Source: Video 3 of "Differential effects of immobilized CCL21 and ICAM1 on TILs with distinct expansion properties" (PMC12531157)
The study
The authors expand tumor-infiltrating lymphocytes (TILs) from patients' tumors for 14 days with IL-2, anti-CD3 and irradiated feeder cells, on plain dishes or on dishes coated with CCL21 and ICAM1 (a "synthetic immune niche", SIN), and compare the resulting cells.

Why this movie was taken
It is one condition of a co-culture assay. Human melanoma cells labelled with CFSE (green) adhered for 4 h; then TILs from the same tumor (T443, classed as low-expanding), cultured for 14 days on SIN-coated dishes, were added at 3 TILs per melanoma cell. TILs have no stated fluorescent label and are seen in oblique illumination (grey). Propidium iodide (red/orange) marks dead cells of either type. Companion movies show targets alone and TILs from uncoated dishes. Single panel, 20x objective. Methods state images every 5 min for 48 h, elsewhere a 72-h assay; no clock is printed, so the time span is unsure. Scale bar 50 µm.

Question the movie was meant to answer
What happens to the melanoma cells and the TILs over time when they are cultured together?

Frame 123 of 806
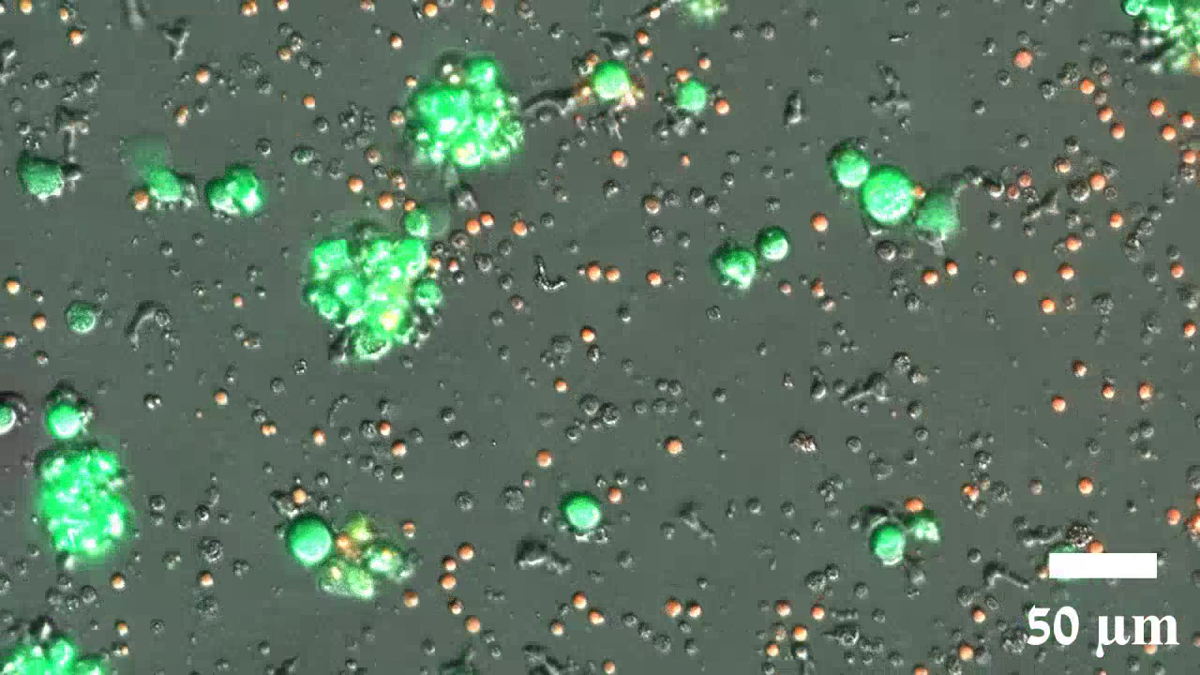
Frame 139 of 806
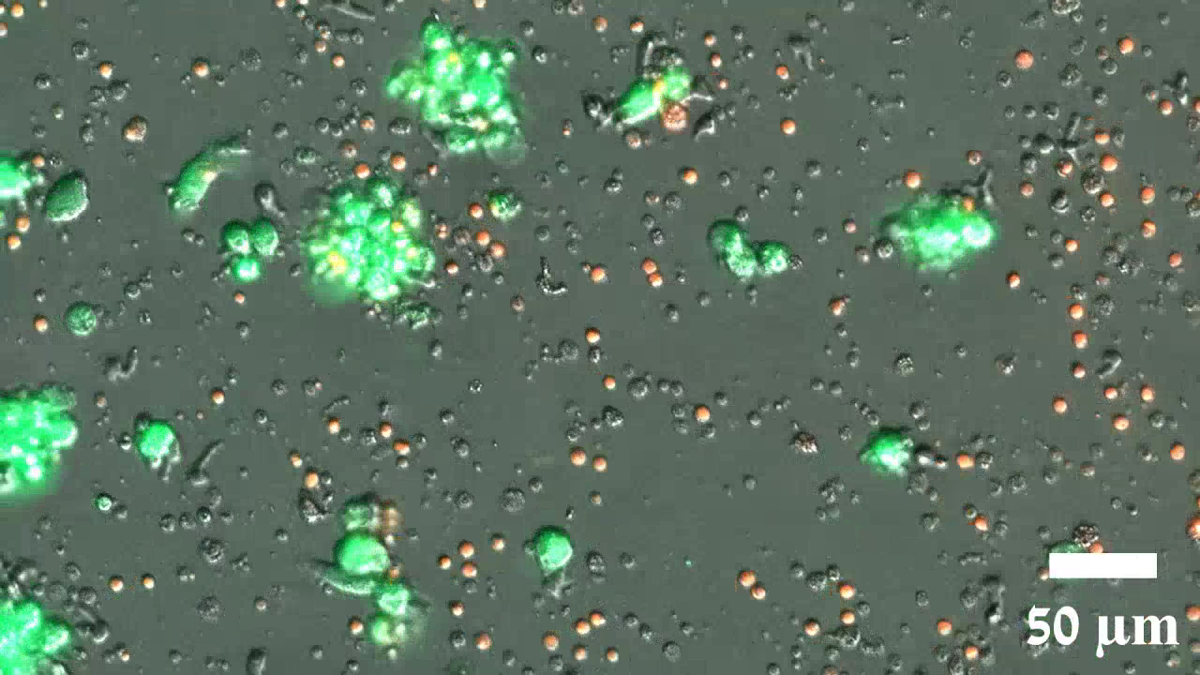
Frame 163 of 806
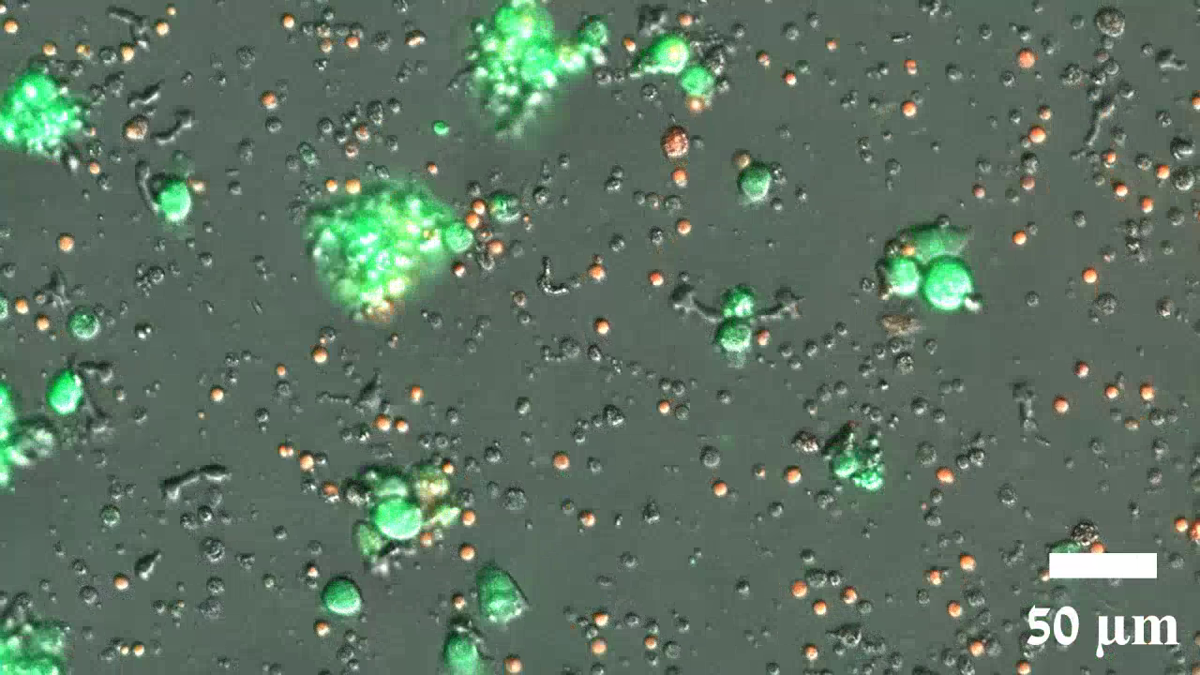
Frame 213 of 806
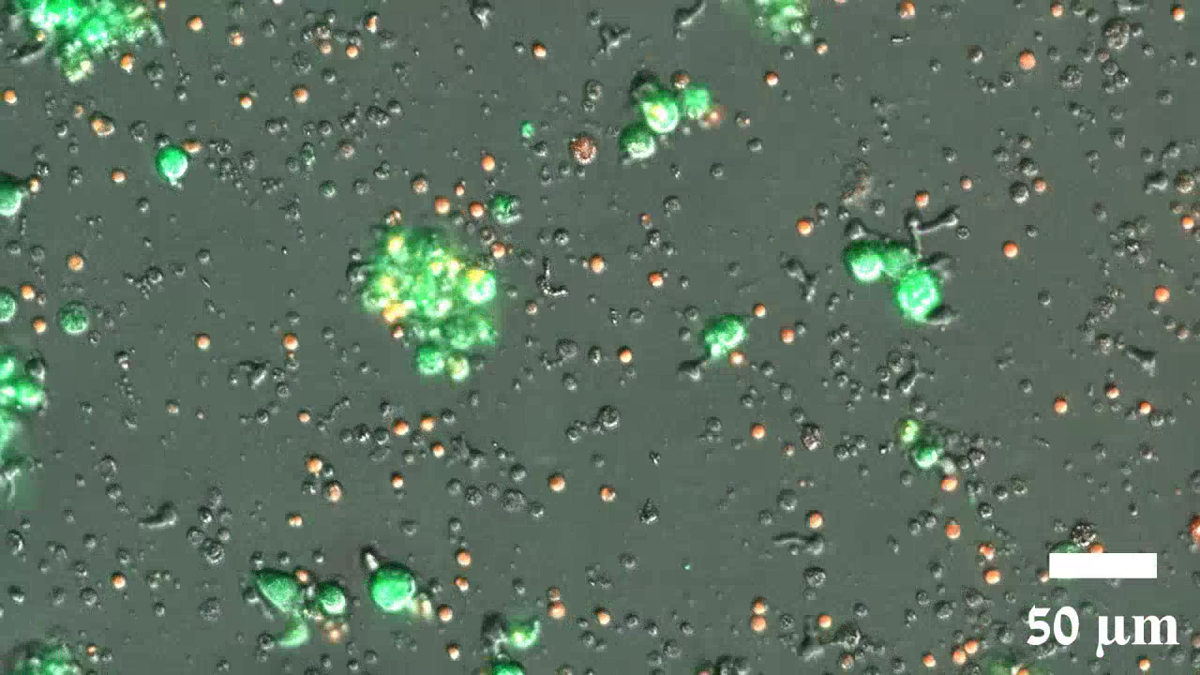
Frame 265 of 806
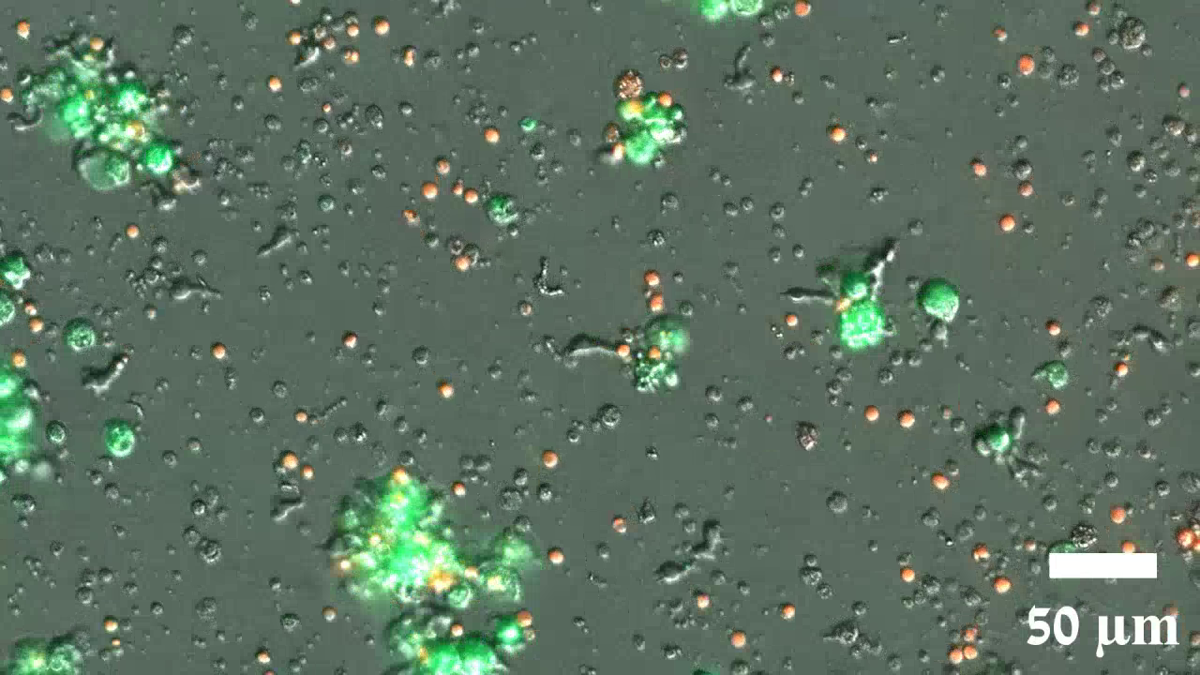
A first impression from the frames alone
A smooth, CFSE-bright melanoma cell carries a compact propidium iodide spot for hours: possible cell-in-cell uptake of a dead TIL. Seen: after the pair lies against dead material, the larger cell carries a small, TIL-sized dye-positive spot (clear around frames 161, 184, 207, 213 and 230) yet stays round, smooth and bright with CFSE, about 6-7 h at 5 min per image. The cluster breaks into lobes only by about frame 253-265. Established: a melanoma cell whose own membrane had failed would be expected to stain its larger nucleus. Cannibalism of lymphocytes by metastatic melanoma cells has been described. Inference: the spot could be a dead TIL engulfed by, or stuck to, a living target. If engulfed, targets would remove effector cells or corpses, and dye-CFSE overlap would overstate target killing. The pattern recurs in several cells, so it may be common.

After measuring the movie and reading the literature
A melanoma cell seems to carry a corpse
In one melanoma cell, a small dead body, probably a T cell, appears to move from the rim to over or into the cell and to travel with it for about six and a half hours before the cell breaks up; the images cannot say whether it was swallowed or only stuck to the cell.

The decisive test cannot be run. Whether this body was swallowed needs z-stacks, a melanoma membrane or nuclear dye, and a labelled TIL; the movie has none. What follows concerns one cell in one movie.

That cell is real. In the upper cluster a melanoma cell about 20 µm across becomes pressed among dead bodies from frame 129. At frame 155 a body, already propidium iodide-positive, sits on its rim; over the next 30 min its centre moves from 1.07 to 0.29 of the cell radius. A spot then recurs on the cell until frame 233, about 6.5 h at 5 min per frame, while TILs tow it and it stays round and bright with CFSE. It loses its shape at 235-239, earlier than the first reader wrote.

The melanoma cell's own nucleus is unlikely: the spot began at the rim, and its 5-7 µm width overlaps that of free dead bodies (median 4.4 µm). The upper-left remnant offered as similar has an 11 µm cap and looks like its own stained nucleus.

Inside or outside stays open. The spot is ringed by green in 28 of 40 frames, against 1 of 22 for a body attached to the neighbouring cell. None of 25 in-focus frames puts it beyond 0.9 of the radius, and its relief is about half that of free or attached bodies. Against this, 3 of those 25 frames lie further out than a fully internal body should, the green ring is open in all four kept frames from 225 to 231, and frames 219 and 225 show material at the edge. In Video 2 dead TILs plainly lie over live spread cells and appear 'inside' them, with overlapping relief. I put surface attachment at 43% and engulfment at 42%.

There was no clean repeat in five other movies. Target-only controls show no ringed spots, but have few dead bodies. 'May be common' is not supported. TIL identity, host viability and any link to the later break-up are untested.

The source paper passages I read do not describe this; the Supplementary Fig. 5 legend equates green with live targets and dye with dead cells. Its image could not be opened. The nearest known paper shows melanoma cells engulfing dead melanoma cells; tumour cells also internalise lymphocytes, and autologous TILs induce melanoma-in-melanoma structures. What is left as new is the setting alone, plus a caution: dye overlying a green target does not by itself show that the target is dead.

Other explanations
1) Dead TIL stuck to the surface, above or beneath, or in a pocket: 43%, level with engulfment. For: Video 2 shows PI+ bodies overlying spread green cells for many frames; the rim positions at 157, 219 and 225-231. Against: 28 of 40 ringed frames, r/R and weak relief. A body on top of a 20 µm cell should defocus at NA 0.95; one underneath would not (inference).
2) Live TIL entered and died inside (emperitosis): 3%. It was already PI+ at the rim at 155.
3) The melanoma cell's own nucleus or a leaky compartment: 10%. For: such staining occurs in the upper-left remnant and probably in Video 5, and the cell later breaks up. Against: small size and origin at the rim.
4) Display, compression or registration artefact: 2%. The spot stays compact and moves with the cell; blocky chroma compression limits edge placement.

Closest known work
Nearest: PMC10453162 (opened by passages). All twelve primary melanoma cell lines or cultures engulf dead, stained homotypic cells, on average 7.5% adherent and 11.5% in suspension (one line could not be tested adherent). Same: living green melanoma cell with a dead cell. Differs: prey is melanoma, not TIL; overlap was verified by a crescent-shaped host nucleus, unavailable here. Its reference list includes Lugini 2006, 'Cannibalism of live lymphocytes by human metastatic but not primary melanoma cells' (title seen, not opened).
PMC3824662 (opened by passages): CD8, CD4, NK and LAK cells enter MCF7 tumour cells and die inside through granzyme B. Differs: prey enters alive.
PMC3610684 (opened by passages): human immune cell lines internalised by many tumour lines, including B16 melanoma. Differs: live entry, no autologous TIL killing assay.
PMC9489212 (opened by passages): autologous TIL plus patient melanoma leaves melanoma-in-melanoma structures among survivors. Same assay type; prey is a tumour cell.
Left as new: only the setting (a possible dead-TIL uptake in one autologous killing-assay target), unproven.

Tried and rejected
The upper-left dye-capped remnant as a repeat: cap is nucleus-sized on a static dead remnant. Ringed-spot counts as an engulfment rate: mostly aggregates or overlying corpses. A second main-movie cell (261-321): its spots sit between cells or at edges. Low relief as proof of engulfment: overlaps with Video 2 overlying bodies. The independent-frame probabilities printed in a check: frames are not independent, so not used. Automatic circle fits at 183-189, 209 and 219 landed wrongly and were not used. First CFSE contour lost the outline where PI overlaps.

